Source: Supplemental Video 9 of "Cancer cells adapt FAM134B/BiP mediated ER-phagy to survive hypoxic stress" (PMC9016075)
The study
The authors use human MCF-7 breast cancer cells to ask how cancer cells deal with endoplasmic reticulum (ER) stress under low oxygen, produced either with 1% O2 or chemically with cobalt chloride (CoCl2, 500 µM). They also test vitexin (20 µM), a plant flavone glucoside chosen by computer docking as a candidate ligand of the ER chaperone BiP.

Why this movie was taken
It is one of two movies (8 and 9) cited for vitexin-treated cells. Cells were transfected with GFP-WIPI-1 (presumably the green channel; used as an autophagosome marker) and mCherry-ER-3 (presumably red; calreticulin-KDEL, an ER marker), so overlap would look yellow. The file has no descriptive caption: whether this cell received vitexin alone or vitexin with CoCl2 is unsure. Single panel, live imaging on a Leica SP8 confocal or THUNDER microscope. The methods state one image every 20 min over 24 h, but the file has 26 frames and no clock, so the time per frame is uncertain. No scale is given.

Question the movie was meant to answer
In a vitexin-treated cell, how do the WIPI-1 and ER signals, and the cell itself, behave over time?

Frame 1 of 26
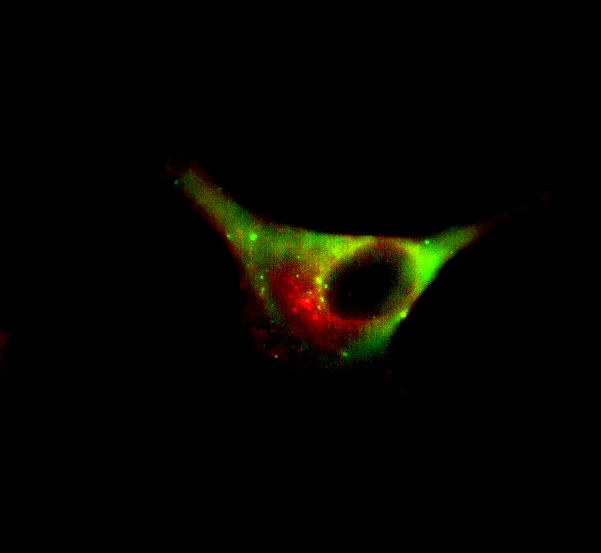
This MCF-7 cell carries reporters for two linked systems. mCherry-ER-3 marks the ER, where BiP and other chaperones fold proteins. GFP-WIPI-1 reports early autophagy: in other cells, WIPI-1 leaves the cytosol to bind PI3P on membranes where autophagosomes form, often beside the ER, so diffuse signal condenses into puncta. Misfolded protein draws BiP off the stress sensors, and the resulting unfolded protein response can increase autophagy, including of the ER itself. Vitexin, a predicted BiP ligand, may shift this balance; whether CoCl2 is also present is unknown.

The cell is alive-looking and attached, stretched between two tapering processes, with a smooth oval nucleus that excludes both markers. Most WIPI-1 is still diffuse in the cytosol, especially at the bases of the processes, but a modest number of puncta show that some autophagic membranes have probably already formed. The ER is densest on one side of the nucleus and continues around it as a thin rim. Bright mCherry spots within that mass could be ER-derived material in lysosomes, where mCherry survives acid, or clumped reporter. Several WIPI-1 puncta lie between this mass and the nucleus, some overlapping ER signal, which fits ER-associated autophagy but does not prove ER is being engulfed.

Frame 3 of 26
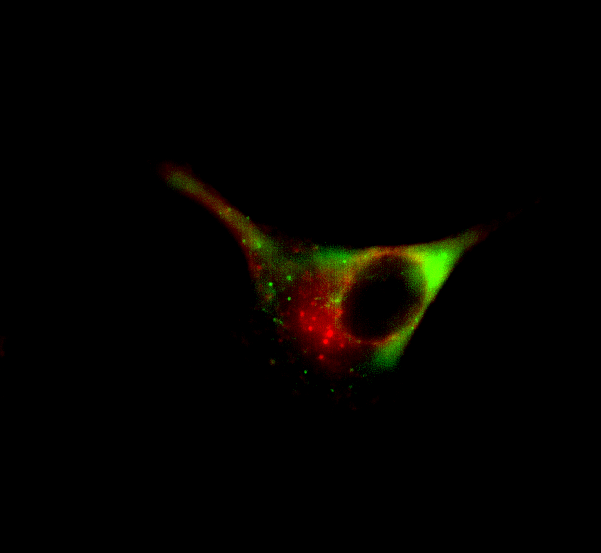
The cell keeps turning over its early autophagic membranes without clearly making more of them. WIPI-1 puncta change position from frame to frame; the bright group beside the nucleus has dwindled to a fainter, irregular patch, while puncta are scattered through the ER-side cytoplasm and its outer margin. In other cells the ER sites where autophagosomes form grow, shrink and vanish once the autophagosome is complete [PMC9562894], so these are probably largely new sites, although vesicle movement or focus could contribute.

The mCherry spots within the ER mass are now rounder and more separate, and most lack WIPI-1. ER cargo in lysosomes and reporter aggregates both remain possible; lack of WIPI-1 does not settle it, because in other work WIPI-1 can persist on finished autophagosomes and overlap the lysosomal protein LAMP1 [PMC4493456].

Diffuse WIPI-1 on the ER side has lost more than half its signal, yet the base of the opposite process keeps most of its own, so uniform bleaching cannot explain it; local thinning is more likely than wholesale recruitment to puncta. The cell body and nucleus have shifted while the longer process stays extended and narrows, suggesting that adhesion and contractility persist.

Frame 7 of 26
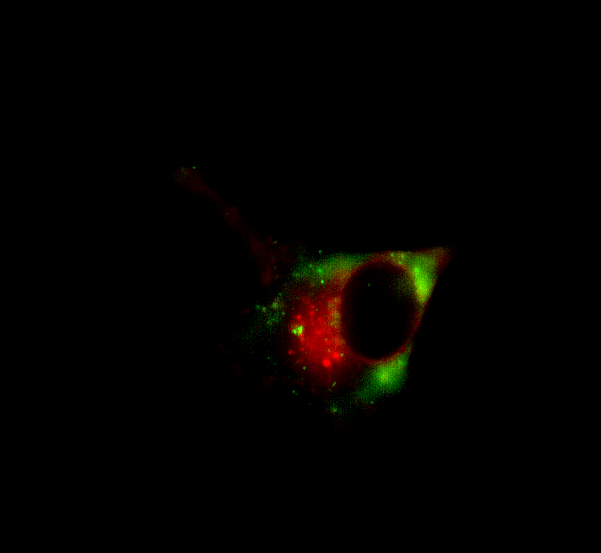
The cell body is probably flattening as it remodels, while autophagy sites keep turning over beside the ER. The shorter process retracts steadily into a blunt corner; the nucleus turns by tens of degrees until upright, and its profile broadens by roughly a tenth as the haze over it clears, as expected of a thinner cell, though focus could contribute. The longer process stays attached but loses almost all its diffuse WIPI-1. Faint cytoplasm persists on the ER side and roughly doubles in signal in the lobe beyond the nucleus, but this gain is far smaller than the losses elsewhere: WIPI-1 signal over the whole cell nearly halves and mCherry drops by over a quarter. Cytosol moving into the lobe therefore explains only part of the change; thinning below detection, bleaching or a focal shift must account for the rest.

WIPI-1 puncta briefly became larger and brighter, including beside the nucleus, but this was not sustained. The juxtanuclear group then faded as a new cluster formed at the outer edge of the ER mass, touching mCherry spots. In the lobe, a body carrying both WIPI-1 and mCherry becomes visible away from the dense ER. Both contacts make ER-linked autophagosome formation more plausible, but capture of ER remains unproven. The ER mass stays compact, with no sign of wholesale ER loss.

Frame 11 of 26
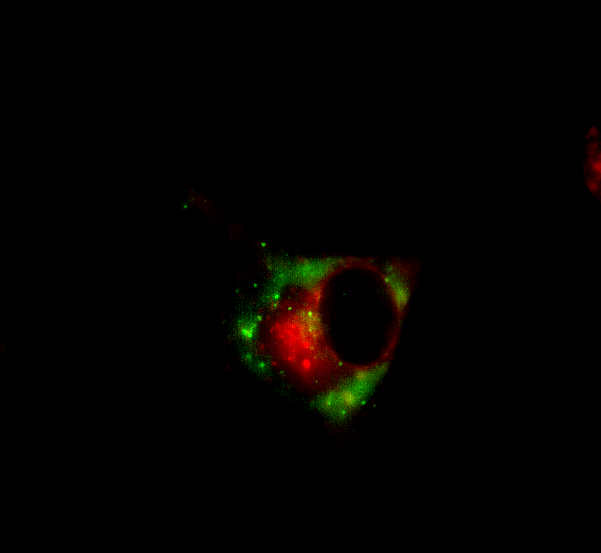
The cell is pulling itself in and shifting toward its ER side while autophagy sites keep turning over. Nucleus, ER mass and trailing corner move together, while the long process shortens from its tip in the opposite direction; stage drift alone cannot explain this, so contractility and adhesion release probably do. Diffuse WIPI-1 fades at the trailing corner but fills the ER-side margin and the lobe below the nucleus, while the whole-cell signal barely changes. That balance favours cytosol redistribution over simple bleaching.

The WIPI-1 cluster that touched mCherry spots was gone one frame later, and a patch at the cell edge was equally brief. The body in the lobe that carries both markers is different: it persists, its two signals stay together, and it moves away from the nucleus, so it is probably a vesicular compartment holding or touching ER material. Puncta have reappeared between ER and nucleus, and a new cluster has built up at the outer margin, beyond the dense ER but over faint mCherry granules. The largest mCherry body within the ER mass gains no WIPI-1 coat, which suits a lysosome or aggregate better than a forming autophagosome. The nucleus remains smooth, with no visible blebbing. An mCherry-positive neighbour enters without detectable WIPI-1, probably reflecting uneven transfection.

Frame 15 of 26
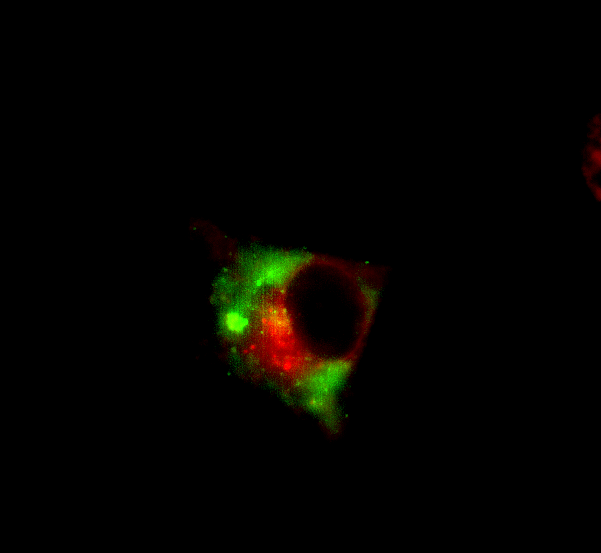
The cell is now gathering WIPI-1 into one large, lasting site that also carries the ER marker, while smaller sites keep turning over. The cluster at the outer margin condenses into a compact body by the next frame, grows about 2.5-fold in apparent area over the following two, then becomes slightly lobed without dispersing. Blur and saturation may exaggerate its size, but its persistence sets it apart from the short-lived puncta. Although it lies outside the dense ER, granular mCherry sits within the WIPI-1 signal and strengthens as the body grows. Equally bright WIPI-1 puncta elsewhere show almost no mCherry, and the granules differ in shape from the WIPI-1 glow, so leakage between channels is unlikely to explain them. The body is probably a cluster of autophagic membranes or PI3P-rich endosomes gathered around ER tubules or ER-derived material; co-aggregated reporters remain possible. This makes it a candidate for ER-linked autophagy, along with the patch between ER and nucleus, but neither shows enclosure or degradation. The smaller double-labelled body moves to the tip of the lobe, then is lost from view.

Diffuse WIPI-1 strengthens around the ER-side margin as the long process shortens and the trailing corner fades further, consistent with cytosol being drawn into a thicker, contracting body. The ER mass narrows but stays bright, and the nucleus shows no fragmentation.

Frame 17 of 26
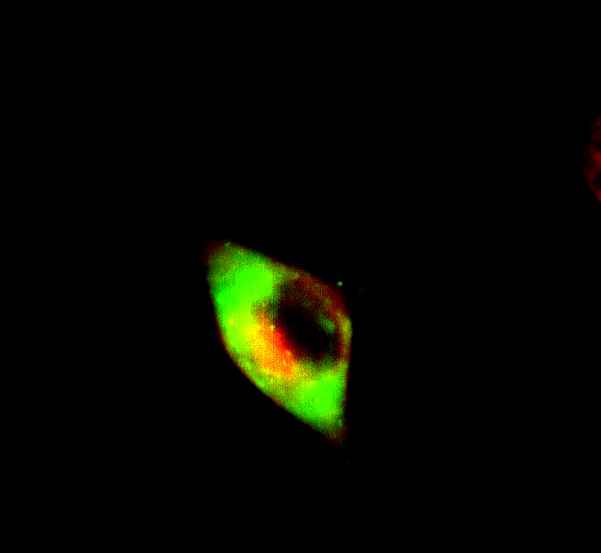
The cell is drawing its edges in and becoming compact, probably thickening as its adhesions loosen. Its jagged ER-side margin becomes a smooth curve, the trailing corner blunts, and the body narrows to a lens with two short points. Diffuse WIPI-1 brightens strongly at both ends of the nucleus and around the ER. The cell's footprint falls by only about an eighth, while its WIPI-1 signal more than doubles and mCherry rises by half; the neighbour's mCherry does not brighten. A thicker body, with more cytoplasm in the imaged slice, is likely, but a focal shift or more reporter may add to it. The new overlap with mCherry therefore probably reflects stacked cytosol and ER more than autophagic capture. Distinct puncta are now masked by the brighter cytosol, so their true number cannot be judged.

The large WIPI-1 body first spreads into a soft patch with its mCherry granules still inside, then can no longer be separated from the saturated cytosol; one mCherry spot remains nearby. It may have dispersed or be hidden.

The nucleus narrows by about a quarter to a third across its short axis while keeping nearly all its length, and WIPI-1 haze appears over it. Sideways squeezing or tilting in a rounding body fits this better than even shrinkage, and the haze probably comes from cytoplasm above or below. Early rounding for mitosis, detachment or pre-death shrinkage all remain possible; no blebbing or fragmentation is visible.

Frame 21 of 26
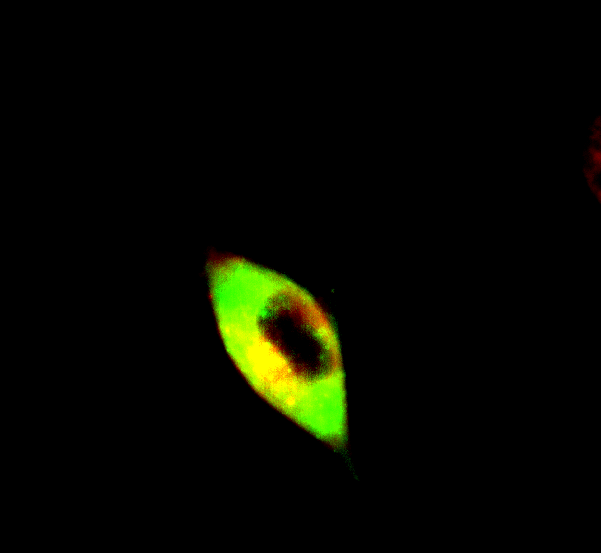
The cell settles into a compact but still anchored form, so the contraction has slowed rather than run on to full rounding. The last corner beside the nucleus smooths away and the body narrows slightly, yet both pointed ends remain, one drawn into a thin, WIPI-1-containing strand, probably a retraction fibre. The nucleus is now a narrow, elongated oval that still excludes most of both markers, which weakens imminent mitosis. No blebbing or fragmentation accompanies the shrinkage, but that is weak reassurance: MCF-7 cells lack caspase-3, and dying ones can show smaller nuclei without apoptotic bodies [PMC2376174]. Slow decline cannot be excluded.

Diffuse WIPI-1 spreads step by step over the ER mass until the two signals overlap almost completely. The mCherry signal also strengthens through the surrounding cytoplasm and the ER rim on the opposite side of the nucleus. Whole-cell signal from both markers levels off as the shape settles, which suits a thicker cell with ER and cytosol stacked in depth better than steadily rising reporter, although clipping hides part of any further rise. ER-phagy would need discrete WIPI-1 structures on ER; only a few small puncta remain distinguishable, and the large WIPI-1 body, if it persists, would be hidden in this glare.

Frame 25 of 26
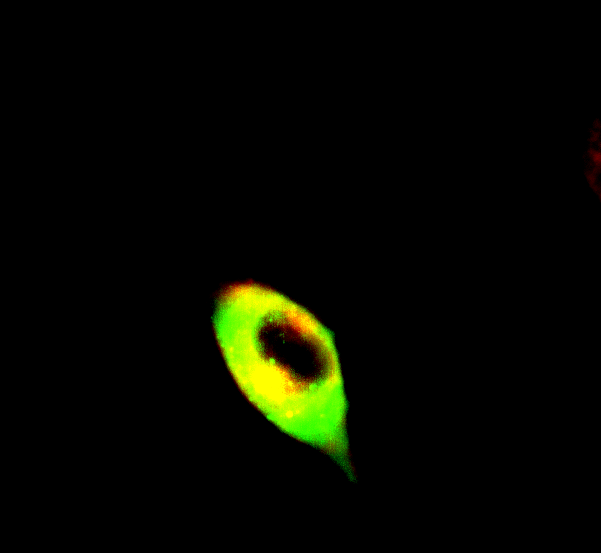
The cell becomes asymmetric: one end lets go and rounds off while the other stays drawn out. The rounding end recedes steadily and the nucleus shifts slightly toward the tapered end, whereas the neighbour stays put, so uneven adhesion and cortical tension are more likely than stage drift. The thin strand vanishes, then a broader WIPI-1-containing tail extends abruptly and is already shortening and thickening one frame later. Brief protrusion, a retraction fibre left as the body pulls back, or a return into focus could explain it. Small WIPI-1-containing projections appear briefly along the nucleus-side edge, probably ruffles or minor blebs, without spreading into sustained blebbing.

The mCherry signal keeps strengthening at the rounded end and in the perinuclear rim, yet its whole-cell total stays flat, so ER is probably being repacked into the thickening end rather than newly labelled. A few small WIPI-1 puncta come and go at the nuclear border, so some autophagy sites probably still form. The persistent mCherry body now carries both signals but shows no distinct WIPI-1 ring, so surrounding cytosol may account for the overlap. The nucleus is unfragmented, but its ER-facing side looks flattened or slightly dented, as if pressed by the packed ER, though ER glare may exaggerate this. In caspase-3-deficient MCF-7 cells an unfragmented nucleus does not exclude early death.

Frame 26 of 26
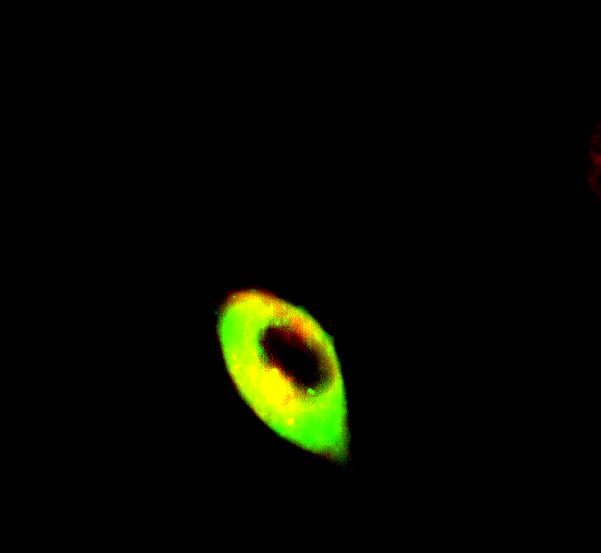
The cell shortens again, withdrawing most of its remaining tail in a single interval while the rounded end keeps receding. Only a faint mCherry-positive trace remains beyond the blunt tip, so the tail was not a lasting protrusion; retraction is likely, though its thin end may also have left focus. The nucleus shifts with the body, stays elongated with a flattened ER-facing side, and still excludes most of both markers. The cell therefore ends the movie contracted, without sustained blebbing or nuclear fragmentation; because MCF-7 cells lack caspase-3, which supports both [PMC2376174], this does not establish that it is healthy, and its later fate is unknown.

One WIPI-1 punctum at the nuclear border sharpens while its neighbour is lost against the ER signal, so autophagy sites probably still turn over in small numbers. The mCherry body persists without a WIPI-1 ring, which still favours a lysosome or aggregate. The broad overlap arose as the cell compacted and the signals approached saturation, so it cannot establish ER-phagy. Without an untreated cell or a flux measurement, none of this can be assigned to vitexin.

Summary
In this MCF-7 cell, autophagy sites form and turn over beside the ER while the cell first flattens and draws in its processes, then contracts. Elsewhere, WIPI-1 moves from cytosol to PI3P-rich membranes, so its puncta report early autophagy, not completed degradation. Times are frame numbers; at the stated 20 min per frame the movie would span about 8 h, or 24 h if the frames cover the full experiment.

In frames 1–11, short-lived WIPI-1 puncta come and go near the nucleus and ER mass while the processes retract and the cell body shifts. Two longer-lived bodies carry both markers away from the dense ER: a small one moves through a cytoplasmic lobe (frames 6–13), and a large one forms at the outer margin (frames 11–16). In frames 16–17, the cell rapidly becomes a smooth lens, and the large body and most puncta are lost in bright cytosol. By frame 21, diffuse WIPI-1 overlaps most of the ER. In frames 22–26, one end rounds while the other stays tapered. The nucleus narrows but does not fragment, and no sustained blebbing appears.

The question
The movie answers this partly. It clearly shows contraction (frames 1, 7, 15, 21), an unfragmented nucleus to frame 26, and a change from mostly separate WIPI-1 and ER signals with local overlaps (frames 1–15) to broad overlap (frames 17–26). It does not show that ER was degraded: the broad overlap arrives with compaction and near-saturation, which also hides puncta. The double-labelled bodies before compaction are better candidates for ER-linked autophagy. The cell in Supplemental Video 8, the other movie cited for vitexin, also contracts into broad overlap, while the cells in Supplemental Videos 5 and 6 stay spread. Their treatments are not known here, and with so few cells, uncertain CoCl2 exposure and no flux measurement, vitexin's effect cannot be judged.

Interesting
1. The cell builds a large WIPI-1 body that contains granular ER marker, away from the dense ER (frames 11–16). Its existence and mCherry content are clear, its identity is not: clustered autophagic membranes around ER, a PI3P-rich endosome (WIPI-1 also works on endosomes [PMC13399975]), or co-aggregated reporters. Large WIPI-1 bodies also form in Supplemental Video 6. Test with LC3, LAMP1, a second ER marker, a FYVE-domain PI3P probe, VPS34 inhibition, and a WIPI-1 mutant unable to bind PI3P.

2. WIPI-1 and mCherry brighten as the cell compacts. From frame 11 to 21 whole-cell mCherry doubles and WIPI-1 rises about fivefold despite clipping, while footprint falls by about a sixth; both level off by frame 19. Thickening within the imaged slice is likely, but focus or more reporter may contribute. The neighbour's mCherry fades meanwhile, which argues against a rise in mCherry gain; GFP gain remains unchecked. Test with unsaturated z-stacks, an inert cytosolic marker and blocked translation.

3. The nuclear profile widens by about a sixth as the cell flattens (frames 1–9), then narrows sharply across its short axis during contraction (frames 15–18). Moderate confidence: squeezing, tilting, focus or early condensation could explain the narrowing. Because MCF-7 cells lack caspase-3 and showed no DEVD-cleaving activity when killed with staurosporine [PMC2376174], a caspase-3/7 reporter could miss death. Measure volume with a DNA dye in 3D, inhibit myosin, and follow the cell longer with annexin V and a cytochrome c reporter.

